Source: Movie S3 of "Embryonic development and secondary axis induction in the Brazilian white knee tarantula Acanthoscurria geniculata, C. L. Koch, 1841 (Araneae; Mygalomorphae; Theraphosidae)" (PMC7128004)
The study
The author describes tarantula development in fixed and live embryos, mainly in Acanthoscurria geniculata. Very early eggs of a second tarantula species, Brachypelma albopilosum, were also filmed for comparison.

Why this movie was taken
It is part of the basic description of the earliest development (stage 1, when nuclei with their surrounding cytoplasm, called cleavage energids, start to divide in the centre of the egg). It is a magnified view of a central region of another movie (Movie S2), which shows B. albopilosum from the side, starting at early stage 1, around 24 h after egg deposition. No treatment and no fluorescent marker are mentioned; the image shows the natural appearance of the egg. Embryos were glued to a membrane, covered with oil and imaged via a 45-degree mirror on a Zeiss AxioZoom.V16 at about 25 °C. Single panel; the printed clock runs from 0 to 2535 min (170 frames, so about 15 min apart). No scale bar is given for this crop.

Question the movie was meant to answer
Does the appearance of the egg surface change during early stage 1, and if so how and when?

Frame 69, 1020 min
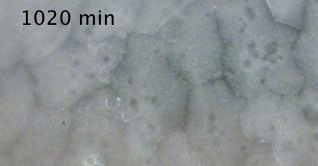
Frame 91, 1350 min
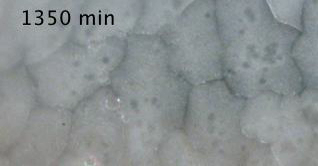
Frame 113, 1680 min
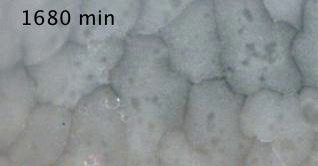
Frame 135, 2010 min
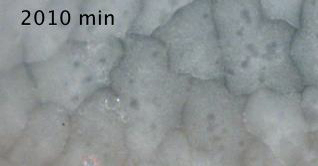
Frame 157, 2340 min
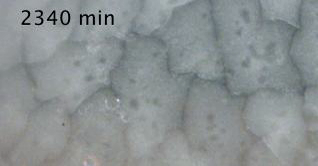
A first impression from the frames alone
A second, weaker burst rounds several blocks together without subdividing any. Seen: between about 1515 and 1800 min several separate blocks bulge or sharpen together (swollen shoulder on the right-hand block, domed pale block, crisp rounded lower-middle block), while junctions stay nearly fixed and no block divides. Inference: the cortex may contract episodically. A link to a deep nuclear cycle or a maternal oscillator is a guess; two events cannot establish a period. If bursts do follow nuclear cycles, fields and nuclei are uncoupled in number at this stage.

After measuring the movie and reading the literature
Tarantula eggs shift repeatedly before nuclei surface
In three of three filmed eggs of one tarantula species, the surface went through separate slow episodes of reshaping (two, two and three) before nuclei came to the surface, and each episode reached different regions at different times.

First the limits. No movie shows nuclei before they surface, so a link to cleavage cannot be tested here, nor can active contraction. One test went against the simplest wave idea: after an episode the surface did not return to its former shape within four hours, in 63 of 63 sector-episodes.

In tarantula eggs the first nuclei divide deep in the yolk while the surface is partitioned into polygonal fields. The first reader saw several fields round up again about 19 hours after the fields formed. That observation holds. Movement in Movie S3 peaks near 585 min, falls, and peaks again near 1725 min. Flow roughly doubles while fixed marks stay within about half a pixel. One lower block becomes rounder and the scalloped pale block becomes a dome. I saw no block divide in the crop, but did not count fields. A slight sharpening of the image near 1600 min may exaggerate the crispness.

The full Movie S2 holds two eggs. Between 350 and 3300 min each has two episodes, in 9 of 9 sectors, at 562 and 1717 min on the left and 697 and 1957 on the right. A shared lamp, heat or focus change cannot explain second episodes four hours apart. A third egg, in Movie S4, has three episodes in 9 of 9 sectors and a weak fourth in 4 of 9. So a second episode occurs in 3 of 3 eggs of this species and a third in 1 of 3.

Regions do not move together. In the left egg the first episode runs from bottom to top over about 150 min; in the right egg the second takes about six hours to reach the left equator. Whether the same route is reused is less certain: it beats rotated maps clearly only for the first two episodes in Movie S4, and no single straight front fits.

The paper reports part of this: its S3 legend notes one internal contraction at field formation, probably a round of nuclear cleavage. Recurrence and staggered timing are not mentioned in the text or legends. The supplementary figures could not be opened. The nearest phenomena are contraction waves in starfish and amphibian eggs and cortical contractions in fly embryos; a limited open-access search found no spider case.

I favour steps of cortical reshaping paced by hidden cleavage, at about 45%. Declining strength, lack of reversal, 11-14 h intervals in one egg against 19-22 h in two, and no third episode in Movie S2 keep stepwise mechanical maturation close, at about 35%. Counting nuclei in eggs fixed before and after an episode would decide.

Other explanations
1. Stepwise maturation or mechanical settling of cortical fields (yolk sedimentation, tension release, torn fields), with no cell-cycle clock: about 35%. For: no reversal, declining amplitude, borders keep sharpening in S4, torn fields in S4. Against: three discrete episodes in S4, quiet gaps, all 9 of 9 sectors take part.
2. Nucleus-independent maternal or cortical oscillator: about 13%. For: whole surface takes part while nuclei are deep. Against: irregular intervals; two or three events cannot establish a period; not separable from nuclear timing here.
3. Focus, light, temperature or mounting artefact: about 4%. Against: fixed marks within about 0.5 px, two eggs about 4 h apart. For: slight sharpening at about 1600 min.
4. Energids arriving at or dividing in the cortex: about 3%. Against: visible only from about 3500-4000 min in S2 and 3000 in S4.
Separate question, whether fields subdivide: none seen in the crop, but fields were not counted egg-wide.

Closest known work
Nearest: PMC7128004 (opened), the source: one internal contraction at field formation with suggested link to cleavage. Left as new: a second episode in 3 of 3 eggs, a third in 1 of 3, staggered timing, independent timing of neighbouring eggs, and lack of reversal.
PMC5636809 (opened): starfish oocyte contraction wave set by a cdk1 gradient; reviews axolotl, Xenopus and jellyfish. Same: spreading, cell-cycle-linked shape change in large eggs. Different: 42 um/min and 7 min; here hours, only a rough 10-16 um/min from poor fits, and no cell-cycle data.
PMC10645513 (opened): Drosophila cortical contractions in cycles 4-6 spread interior nuclei. Same: cortex acts while nuclei are inside. Different: elongated insect egg, no polygonal fields.
PMC4982120 (opened, passages): Parasteatoda early cleavage and threads joining energids to periplasm; no repeated surface episodes in passages read.
PMC9259616 (search abstract only): cricket nuclei move differently from Drosophila's pulsed flows.

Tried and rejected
Drift, lighting, focus: too small or wrongly timed. S2 bump at about 2977 min: imaging jump, also outside the eggs. S4 empty-background pulse at about 1130 min (0.057) is near the second episode, but sector changes there are 0.23-0.63 and peak at sector-specific times. Single straight front in S4: poor fit, rejected. Reversible contract-relax pulse: not supported. Repeated route: weak in S2 left, moderate in S2 right, clear for S4 bursts 1-2 only; p-values in checks come from spatially correlated windows and are not relied on. Late surface-division timing: too irregular to yield a nuclear cycle length. A. geniculata S1: inconclusive. My earlier rough estimate of 6-7 cleavage rounds rested on assumed numbers and is withdrawn as support.

